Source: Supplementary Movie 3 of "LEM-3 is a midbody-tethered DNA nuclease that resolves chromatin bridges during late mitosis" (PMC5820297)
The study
The authors film early C. elegans embryos dissected from the mother and ask where LEM-3, a DNA-cutting enzyme, is found during cell division, and what it does when DNA replication, chromosome structure or DNA repair is disturbed.

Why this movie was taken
It shows LEM-3 when DNA replication is impaired. The embryo was treated with RNAi against mcm-7, a subunit of the replicative helicase (RNAi dose not stated for this movie). The same embryo is shown in two greyscale panels: left, YFP::LEM-3 (the nuclease); right, mCherry::H2B (histone, marks chromatin). Both panels are labelled as intensity scaled 0 / 20000. Spinning-disk confocal time-lapse, about 10 s between frames according to the methods; 200 frames. The printed clock (minutes and seconds) runs from 0'00" to 33'00"; what time zero refers to is not stated. The recording covers the first embryonic division and what follows. No scale bar is given.

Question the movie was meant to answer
Where and when is LEM-3 signal seen, relative to the chromatin, as an mcm-7 RNAi embryo goes through division?

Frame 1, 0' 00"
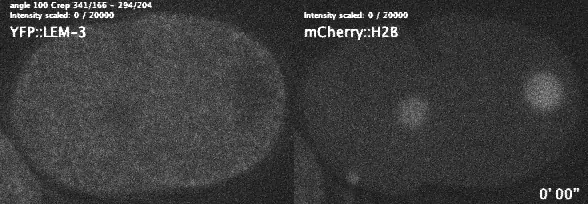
This is a one-cell C. elegans embryo soon after fertilisation, its maternal and paternal genomes still in separate pronuclei. Normally each pronucleus replicates its DNA while the oocyte pronucleus migrates toward the sperm pronucleus. The two then meet, their chromosomes align on one spindle, and the zygote divides unequally. MCM-7 belongs to the helicase that unwinds DNA for replication. Depleting it should leave stretches unreplicated, so sister chromatids could stay physically joined when the spindle pulls them apart. LEM-3, a GIY-YIG nuclease related to human ANKLE1, is a candidate for cutting such links, and the test is whether it gathers where chromatin fails to separate.

For now the zygote is before pronuclear meeting. H2B fills two well-separated round pronuclei, without resolvable condensed chromosomes. The one close to the cortex at one end is probably the sperm pronucleus, marking the posterior; the one nearer mid-embryo is probably the oocyte pronucleus on its way. A small H2B spot at the opposite, presumably anterior, periphery is probably a polar body. LEM-3 is spread through the cytoplasm, with no focus on chromatin. It is dimmer over the posterior pronucleus and faintly so over the other, suggesting that the intact nuclear envelope keeps most of it away from DNA at this stage.

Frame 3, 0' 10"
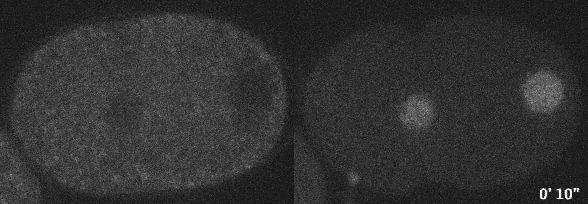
The zygote is still before pronuclear meeting. The presumed oocyte pronucleus sits slightly closer to the sperm pronucleus, which has hardly moved. This fits the start of migration, which in other C. elegans zygotes is driven by dynein carrying the oocyte pronucleus along microtubules from the sperm centrosomes. One small step over 10 s cannot yet establish it, because the focal plane also seems to have shifted. That shift is the likelier reason both H2B discs look larger and crisper, since real nuclear growth or histone import would hardly show so quickly.

The sharper view strengthens the earlier reading of LEM-3. Both pronuclei now appear as dimmer areas within the cytoplasmic signal, including the oocyte pronucleus, where this was only faint before. The nuclease therefore seems largely kept out of both intact nuclei. H2B remains diffuse, with no resolvable condensed chromosomes, and LEM-3 forms no focus on chromatin. Any effect of MCM-7 depletion on DNA replication is not visible yet.

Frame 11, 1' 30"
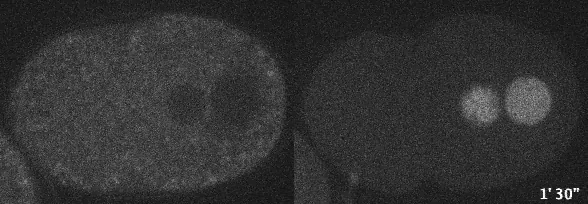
The zygote is bringing its two genomes together. The oocyte pronucleus has crossed roughly a quarter of the embryo's length in 80 s. It sped up to about 4% of that length per 10 s between 0' 50" and 1' 10", while still well short of its partner, and has slowed to about half that as the gap closes. This sustained, one-way travel confirms the migration that was uncertain before, and fits dynein hauling it along microtubules from the sperm centrosomes. The sperm pronucleus has moved a shorter way off the posterior cortex to meet it. The two are nearly touching, but a thin strip of cytoplasm still separates them. Shallow indentations in the cortex near mid-embryo, clearest now, are probably the pseudocleavage furrow, a transient actomyosin contraction typical of this stage.

LEM-3 remains cytoplasmic. Both pronuclei stay dim as they move, so their envelopes are probably still intact. H2B is slightly grainy in the oocyte pronucleus, but the noise leaves chromosome condensation unproven. Migration proceeds despite the MCM-7 RNAi, as expected of a cytoskeletal process; it says nothing about whether replication is complete.

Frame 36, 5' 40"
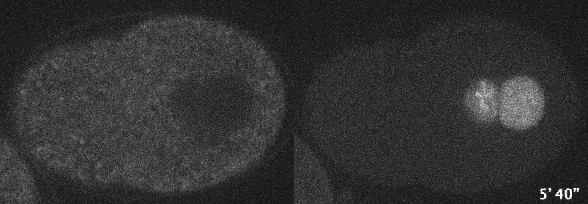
The two pronuclei have met, and the oocyte pronucleus is now condensing its chromosomes ahead of its partner. They came into contact by about 2' 10" and have stayed pressed together in the posterior half, each keeping its own H2B compartment. They have barely moved toward the centre, so centration is not yet evident. In the oocyte pronucleus, H2B gathered into patches from about 3' 30" and now forms bright, thread-like pieces, settling the earlier doubt about its graininess. The sperm pronucleus stays smooth even in this well-focused section, so focus alone does not explain the difference. Replication impaired unequally in the two genomes could delay one, since condensation depends on replication in other C. elegans embryos, but without a control this is a guess.

The furrow deepened until about 4' 20" and is now relaxing, which supports pseudocleavage rather than division. LEM-3 remains outside both pronuclei, whose dim areas have merged into one. Condensing chromatin therefore attracts no visible LEM-3, probably because the envelopes are still closed.

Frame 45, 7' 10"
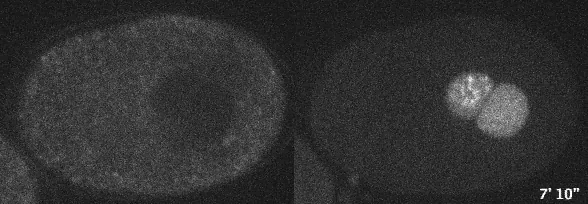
The zygote has begun centring and turning its joined pronuclei. The pair has moved about 6% of the embryo's length toward mid-embryo. From about 6' 30" it also tilts, so the line through both pronuclei, nearly along the long axis before, is now roughly 20-25° off it. In other C. elegans zygotes, dynein pulling on centrosomal microtubules turns this complex until the two centrosomes lie along the anterior-posterior axis for the first spindle. The centrosomes are unlabelled here, so that cause is inferred and the rotation is incomplete. The mid-embryo indentation has now smoothed out without division, confirming pseudocleavage.

The oocyte pronucleus keeps its H2B threads and patches while the sperm pronucleus stays smooth throughout, so their asynchrony is no brief lag. A delayed or under-replicated paternal genome remains a guess. LEM-3 is still excluded from both pronuclei, which argues that their envelopes remain closed and that MCM-7 depletion alone does not bring visible LEM-3 to chromatin at this stage.

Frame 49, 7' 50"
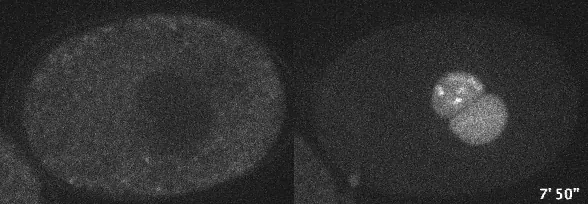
The zygote is now centring and rotating its joined pronuclei faster. In 40 s the pair has moved a further 7% or so of the embryo's length, nearly as far as in the previous 90 s, leaving it just posterior of mid-embryo. The line through the pronuclei has swung from about 20-25° to roughly 45° off the long axis, mostly in the last 10 s, though a focal shift may exaggerate that step. If the centrosomes flank the contact between the pronuclei, as in other C. elegans zygotes, they are about halfway to the anterior-posterior axis.

In the oocyte pronucleus, H2B alternates between short threads and fewer, brighter clumps from one frame to the next. Because the nucleus is turning through a thin optical section, this more probably shows different stretches of already condensed chromosomes than a new step of condensation. The sperm pronucleus is still smooth, so the asynchrony persists. The LEM-3-poor area travels with both pronuclei, and no LEM-3 focus marks the condensing chromatin, as expected while the envelopes remain closed.

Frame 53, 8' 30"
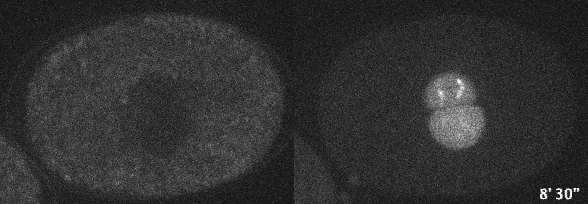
The zygote has almost finished centring and rotating its joined pronuclei, which places them for a first spindle along the anterior-posterior axis. Over 40 s the pair has moved another 6% or so of the embryo's length and now lies close to mid-embryo. The line through the pronuclei has swung from about 45° to 75-80° off the long axis, fastest in the first 10 s and slowing after. This steady turn over successive frames supports real rotation rather than focal drift. If the unlabelled centrosomes flank the contact, they are within about 15° of the long axis.

In the oocyte pronucleus, H2B still forms short threads and patches, with no clear change in condensation beyond what a turning nucleus would show. The sperm pronucleus is still smooth. Both keep sharply bounded diffuse H2B and still exclude LEM-3, consistent with closed envelopes; no LEM-3 focus marks the chromosomes.

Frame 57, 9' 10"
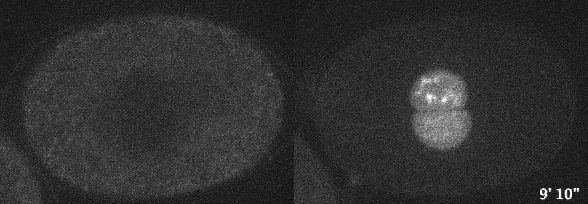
The zygote has finished turning its joined pronuclei and brought them to mid-embryo, ready for a first spindle along the anterior-posterior axis. The line through them reached about 85° to the long axis by 8' 50" and then held. Translation continued, adding about 5% of the embryo's length, and leaves the pair at or just anterior of centre. Rotation stopping while movement goes on suggests that the centrosomes, unlabelled here but presumably flanking the contact, are now aligned and the pulling forces roughly balanced across the axis.

Bright H2B clumps in the oocyte pronucleus happen to lie mostly near its partner in this section, but their position changes from frame to frame, so no gathering toward the contact can be read from them. The sperm pronucleus still shows no lasting condensed chromatin, so the asynchrony outlasts centration; a paternal replication delay remains a guess. Diffuse H2B stays sharply bounded, so nuclear envelope breakdown is not evident. LEM-3 remains low over both pronuclei, with no chromatin focus; its softer edge is probably weaker focus or signal, not entry.

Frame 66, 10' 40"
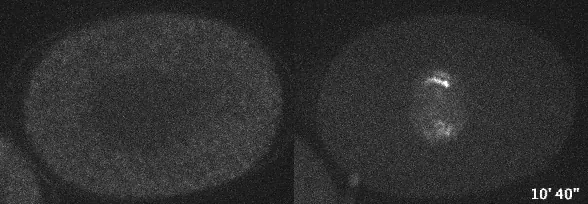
The zygote has entered mitosis: both pronuclei are losing their barrier to the cytoplasm, so the spindle can reach the chromosomes. Unbound H2B leaks out, first from the oocyte pronucleus, already dimmer than its partner by 10' 10", and then from both by 10' 30". A faint shared outline persists, consistent with the gradual envelope breakdown known in C. elegans zygotes.

The maternal chromosomes gather from scattered clumps into a compact bar. It lies far from the contact and roughly along the long axis, so it is not yet a metaphase plate. Spindle microtubules, unlabelled here, may be pushing the chromosomes outward. The paternal chromatin appears only now, as a loose, faint cluster at the opposite side; it enters mitosis poorly condensed, as incomplete replication might cause.

LEM-3 remains low over this region, with softer, broader edges but no chromatin focus. Loss of the barrier has therefore not been enough to concentrate it visibly on DNA.

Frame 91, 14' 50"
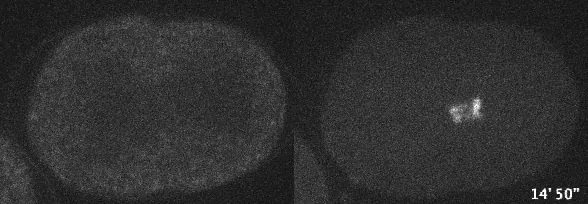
The zygote has assembled its first metaphase plate and begun anaphase, but its sister chromatids are separating untidily. The maternal and paternal chromosomes converged until they formed one plate across the long axis by about 13' 30". The paternal half stayed looser and dimmer, so the two genomes remain unequal even here. Two parallel rows of chromatids appear at 14' 20", which times anaphase onset. At 14' 20" to 14' 40" they form a U, still joined by clear H2B on the side where the paternal half lay, so the less condensed genome probably separates worst. Now two masses lie about 8% of the embryo's length apart along the axis, the posterior one bar-like and the anterior one ragged, with H2B between them. Such lagging links are what unreplicated DNA predicts, although separation is still at an early stage.

The chromosomes have shifted about 9% of the embryo's length posteriorly, as expected for unequal division, and a shallow cortical dip may be starting cytokinesis. LEM-3 shows no focus on or between the masses. Its dim area now extends along the axis beyond the chromatin, probably reflecting exclusion by the spindle and asters.

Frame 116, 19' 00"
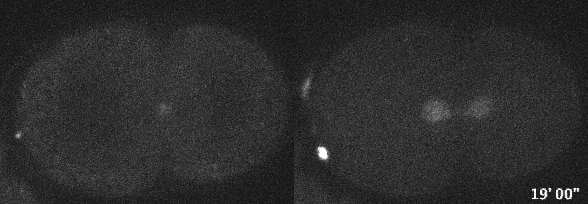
The zygote is exiting mitosis and dividing, but its sister genomes are parting too slowly. Their spacing grew from about 11% of embryo length at 15' 30" to about 17% now, against about 21% at the same time after anaphase onset in an untreated embryo from the same study. The LEM-3-poor areas, probably the asters, meanwhile lie about half the embryo's length apart, at least as far as there. The poles have therefore probably separated normally while unreplicated DNA held the sisters back; weak pulling now looks less likely. The chromatin nevertheless decondensed and swelled from about 17' into two round nuclei beside the furrow. H2B between them is faint.

The cortical dip has become a true two-sided cytokinetic furrow, though its closure is unresolved. LEM-3 has gathered between the nuclei: a faint haze by about 15' 20", one minute after anaphase onset, then compacted into a spot level with the furrow. This fits the spindle midzone being squeezed into a midbody. The untreated embryo also gathers LEM-3 at its midbody, without a visible bridge, but shows no clear signal for nearly 5 min. Other work likewise finds earlier arrival after mcm-7 RNAi (PMC11975286), so the location is normal and the early arrival probably reflects the trapped DNA. Another bright LEM-3 spot flickers at the anterior edge beside an H2B body, probably a polar body.

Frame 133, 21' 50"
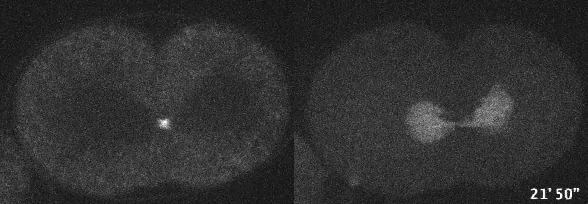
The daughter nuclei are still tied together by chromatin as the cell tries to divide, and LEM-3 is accumulating on that tie. The doubtful H2B between the masses is now a clear bridge: a beak points from the posterior nucleus by 19' 30", a faint strand crosses by 20' 00", and now both nuclei taper into it. They have swollen and moved from about 17% to 25% of embryo length apart, against about 35% at this stage in the untreated embryo, so the strand is probably under tension. This supports unreplicated, still-joined sister DNA over weak pulling alone.

The LEM-3 spot sits where the bridge is thinnest and dimmest, and has become compact and much brighter; the brief dimming near 21' 20" affects both markers and is focal. It stands about three times the cytoplasmic level above its surroundings, compared with about once in the untreated embryo at the same time after anaphase onset. One embryo of each is weak evidence, but stronger accumulation after mcm-7 RNAi is also reported elsewhere (PMC11975286), so the bridge probably draws in extra LEM-3. The nuclease is well placed to cut trapped DNA, but the thin point could equally be stretching or midbody squeezing, and no break is shown. LEM-3 stays low over the nuclei. The furrow has deepened, more on one side, but its closure remains unresolved.

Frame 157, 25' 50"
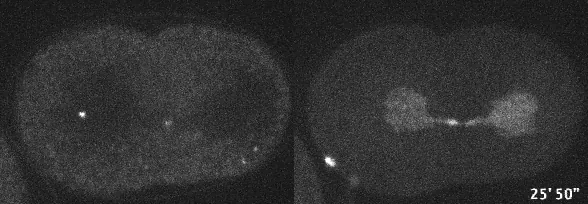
The daughter nuclei are pulling further apart without shedding the chromatin that ties them, while LEM-3 declines at the midbody. Their spacing has grown from about 25% to nearly 40% of embryo length, and the bridge is now a long thread. From about 24' 30" H2B builds a bright bead just anterior of the LEM-3 site, perhaps compacted chromatin held up there. The narrow dim gap at that site persists, but the strands stay aligned without recoiling, so cutting is unproven.

LEM-3 fades from about 23' 10" to a faint spot, while its cytoplasmic level does not fall, which argues against bleaching. The midbody spot of the untreated embryo also fades, about 10 min after anaphase onset and with no bridge in sight. The decline therefore probably follows the ageing of the midbody rather than completion of cutting. A new bright LEM-3 spot appears abruptly at 25' 10" poleward of the anterior nucleus, off its chromatin. A similar spot had sat at the anterior edge until about 23' 10", so it might be the polar-body midbody remnant, now internalised, but its path is unseen.

The furrow notches have become shallow. Either the daughters are flattening together, as after normal cleavage, or the furrow is regressing around trapped chromatin; without a membrane marker I cannot tell.

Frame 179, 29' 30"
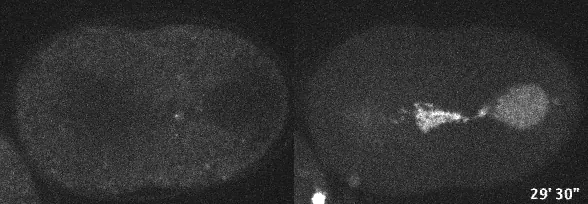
The anterior daughter enters its next mitosis still tied to its sister by chromatin. Its diffuse H2B fades from about 27' and is nearly gone by 28' 20", indicating nuclear envelope breakdown, while its chromatin condenses and gathers against the bridge. By 29' 30" most forms a bright wedge tapering into the bridge, with fragments left poleward, so the trapped strand probably tethers it off-centre. The posterior nucleus stays round and diffuse. The anterior cell normally leads, by a little over 2 min in the untreated embryo of the same study, so this lag is still too short to judge. Two nuclei out of step also favour separate daughters over a regressed furrow, though membranes are unseen.

LEM-3 persists only as a faint spot at the thin gap and does not spread onto the condensing chromatin. Cutting remains unproven.

The anterior cell also seems to take in a polar body. Between 26' 20" and 26' 50" a compact H2B body moves from the anterior edge about 15% of the embryo's length inward and stops beside the other, fading LEM-3 spot. Anterior-lineage cells normally engulf the second polar body (PMC11581207), and the meeting supports reading that spot as its midbody remnant.

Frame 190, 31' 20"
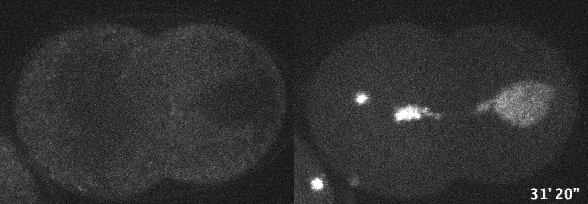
The anterior daughter is drawing its chromatin away from the bridge and probably building its mitotic spindle. Its H2B wedge has compacted into a short bar lying along the long axis, while its LEM-3-poor area extends across that axis. This fits the transverse spindle normal for this cell, although separation has not begun. The bar has moved about 8% of embryo length anteriorly, so the tether is yielding. The bridge gap widens as its strand grows faint. The strand can still be followed at 31' 10" and drops to background only in the present frame. Because the retreat is steady, without a snap, and LEM-3 dims in the same frame, a small focal shift is as likely as a cut.

LEM-3 breaks into a few faint puncta along the gap by 30' 30", which are barely visible now, and no new enrichment accompanies the thinning seen so far. The posterior nucleus stays diffuse, beaked and LEM-3-poor, still lagging.

The cortical notches deepen again, probably as separate daughters round up for mitosis, making furrow regression less likely. The compact anterior H2B body is probably the internalised polar body coming into focus.

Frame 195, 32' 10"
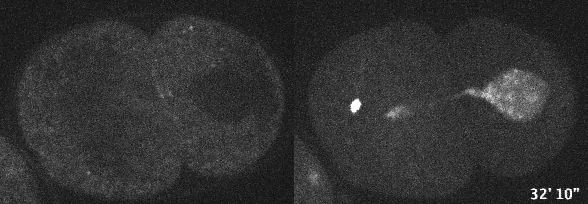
The two daughters are still joined by chromatin, even as the anterior one stays in mitosis. A fine H2B strand spans the gap at 31' 30" and 31' 40" and is partly visible now, so the tie has not been severed or stretched away. LEM-3 stays with it as a few faint puncta on the thin strand, close to the posterior beak, weak in the present frame. The nuclease therefore remains at the tie without visibly severing it.

The anterior chromatin moves only slightly farther anteriorly and shows no anaphase; its sudden dimming now is probably focal. The posterior nucleus looks grainier, perhaps beginning condensation, but its diffuse H2B and LEM-3 exclusion suggest a closed envelope. It now trails anterior breakdown by almost 4 min, longer than the 2 min 20 s or so in the untreated embryo from the same study. This favours a checkpoint delay, which is known to hold back this cell more than its sister (PMC5058509), although each lag comes from one embryo. Deepening notches and a faint curved boundary strengthen the case for separate, rounded daughters.

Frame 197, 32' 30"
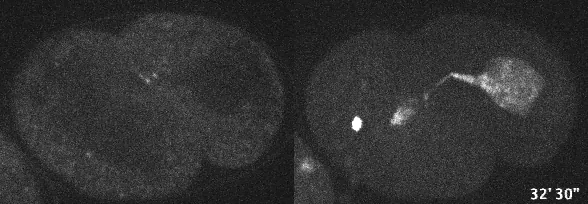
The two daughters are now skewing past each other, which bends the chromatin tie without breaking it. Within 20 s their presumed contact, judged from the cortical notches, tilts by about 20°, roughly twice as much as the line from the polar body to the posterior nucleus. So the embryo is not merely rolling as a rigid body. The anterior chromatin bar and LEM-3-poor spindle area also turn obliquely, fitting the spindle skew known in this cell, though the chromatin shows no anaphase separation. The bar has brightened again, confirming that its dimming was focal.

The bridge now kinks sharply where the posterior beak narrows, and LEM-3 puncta travel with that point, so the strand is probably held at the old midbody. The three puncta form a small V, not all along the H2B strand, suggesting midbody-remnant attachment besides DNA. Their brightening accompanies sharper H2B, so new recruitment is unproven. The posterior nucleus remains diffuse, LEM-3-poor and unbroken.

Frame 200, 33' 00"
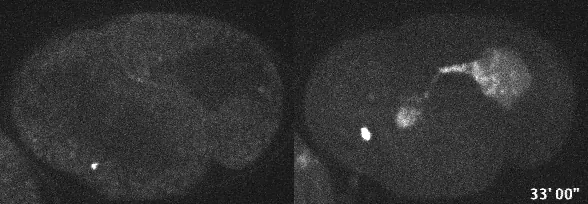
The two daughters end the recording still joined by chromatin, with no anaphase in the anterior cell about 4 min 40 s after its envelope opened. The same cell in the untreated embryo took about 2 min 10 s, so its mitosis is strongly delayed, perhaps by a poorly attached spindle. The cells keep skewing: the polar body and posterior nucleus shift in opposite directions, while the posterior beak swings round its kinked tip like a hinge. H2B anterior to the tip fades to a broken trace, but the beak does not recoil and the chromatin masses draw closer, so a shift out of focus is likelier than cutting.

A LEM-3 spot brightens steadily in the anterior cytoplasm, away from H2B, and drifts roughly with the polar body; it is probably a midbody remnant coming into focus. LEM-3 at the tie weakens to a dot and a faint line along the presumed cell contact.

H2B is patchier in the posterior nucleus beside the bridge, perhaps early condensation, but its envelope still seems closed.

Across the movie, LEM-3 gathers at the midbody, where the bridge crosses, not on chromatin generally. It does so without a visible bridge too, but earlier and more strongly here; its cutting there remains unproven.

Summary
The zygote must replicate its maternal and paternal genomes before its spindle can separate the sister chromatids; MCM-7 depletion should leave some of them joined. The pronuclei met by about 2' 10", with only the oocyte pronucleus visibly condensed by 5' 40", then rotated and centred until about 9' 10". Their envelopes opened around 10' 30", and a plate with a looser paternal half formed by 13' 30".

Anaphase began at about 14' 20", with the two rows of chromatids still linked on the paternal side. The sisters parted more slowly than in the study's untreated embryo although their poles probably did not, and two nuclei re-formed beside the furrow from about 17'. A chromatin bridge was clear by 20' 00" and stretched as the nuclei moved to nearly 40% of embryo length apart by 25' 50". LEM-3, largely excluded from intact nuclei, gathered at the spindle midzone from about 15' 20" and then at the presumed midbody, brightened by 21' 50" and faded from 23' 10".

The anterior daughter's envelope opened by about 28' 20", before its sister's, and it had not reached anaphase by 33' 00". The daughters were then probably still joined; no cut was seen.

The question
Largely answered. LEM-3 is mainly cytoplasmic and low over pronuclei and nuclei (0' 00", 7' 10"). It forms no focus on chromatin when the envelopes open (10' 40") or in early anaphase (14' 50"). It first concentrates between the separating masses, as a haze by about 15' 20" and a spot level with the furrow at 19' 00". It is bright at 21' 50", on the thinnest part of the H2B bridge, peaks within the next minute, and persists weakly there at 29' 30" and 33' 00".

The untreated embryo of the same study shows that LEM-3 comes to the midbody without a visible bridge. Here it arrives about 1 min rather than nearly 5 min after anaphase onset and peaks about three times higher. That is one embryo of each, but later work reports the same earlier and stronger accumulation after mcm-7 RNAi (PMC11975286). The midbody therefore sets the place, and trapped DNA probably sets how soon and how much. Cutting is not shown.

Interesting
1. The sperm pronucleus stays smooth for minutes while the oocyte pronucleus condenses (5' 40" to 9' 10"), and the paternal side separates worst (14' 20" to 14' 50"). A second mcm-7-depleted embryo in the study also shows looser paternal chromatin. Condensation needs replication, yet the male pronucleus normally replicates earlier or faster (PMC4521082), so a greater paternal failure would be unexpected. The asymmetry is clear, its cause a guess. Compare untreated embryos and label nascent DNA in both pronuclei.

2. LEM-3 fades from the midbody while the bridge persists (25' 50"), as it fades in the untreated embryo without one. Its departure may follow the midbody's life rather than completed cutting. I am fairly sure of the fading, less sure that the bright spot in the anterior cell is the polar body's midbody remnant. Film LEM-3 with midbody and membrane markers, and test nuclease-dead LEM-3 for bridge lifetime.

3. The posterior nucleus still seems closed at 33' 00", over 4 min after anterior breakdown, against about 2 min 20 s untreated. The anterior cell, in contrast, reached envelope breakdown about 14 min after the first anaphase in both embryos. Partial MCM-7 loss can activate the replication checkpoint (PMC4521082), which delays the posterior cell more (PMC5058509), or the tether may disturb the cycle. The lag is well supported, its cause uncertain. Film more embryos and remove ATL-1 or CHK-1.

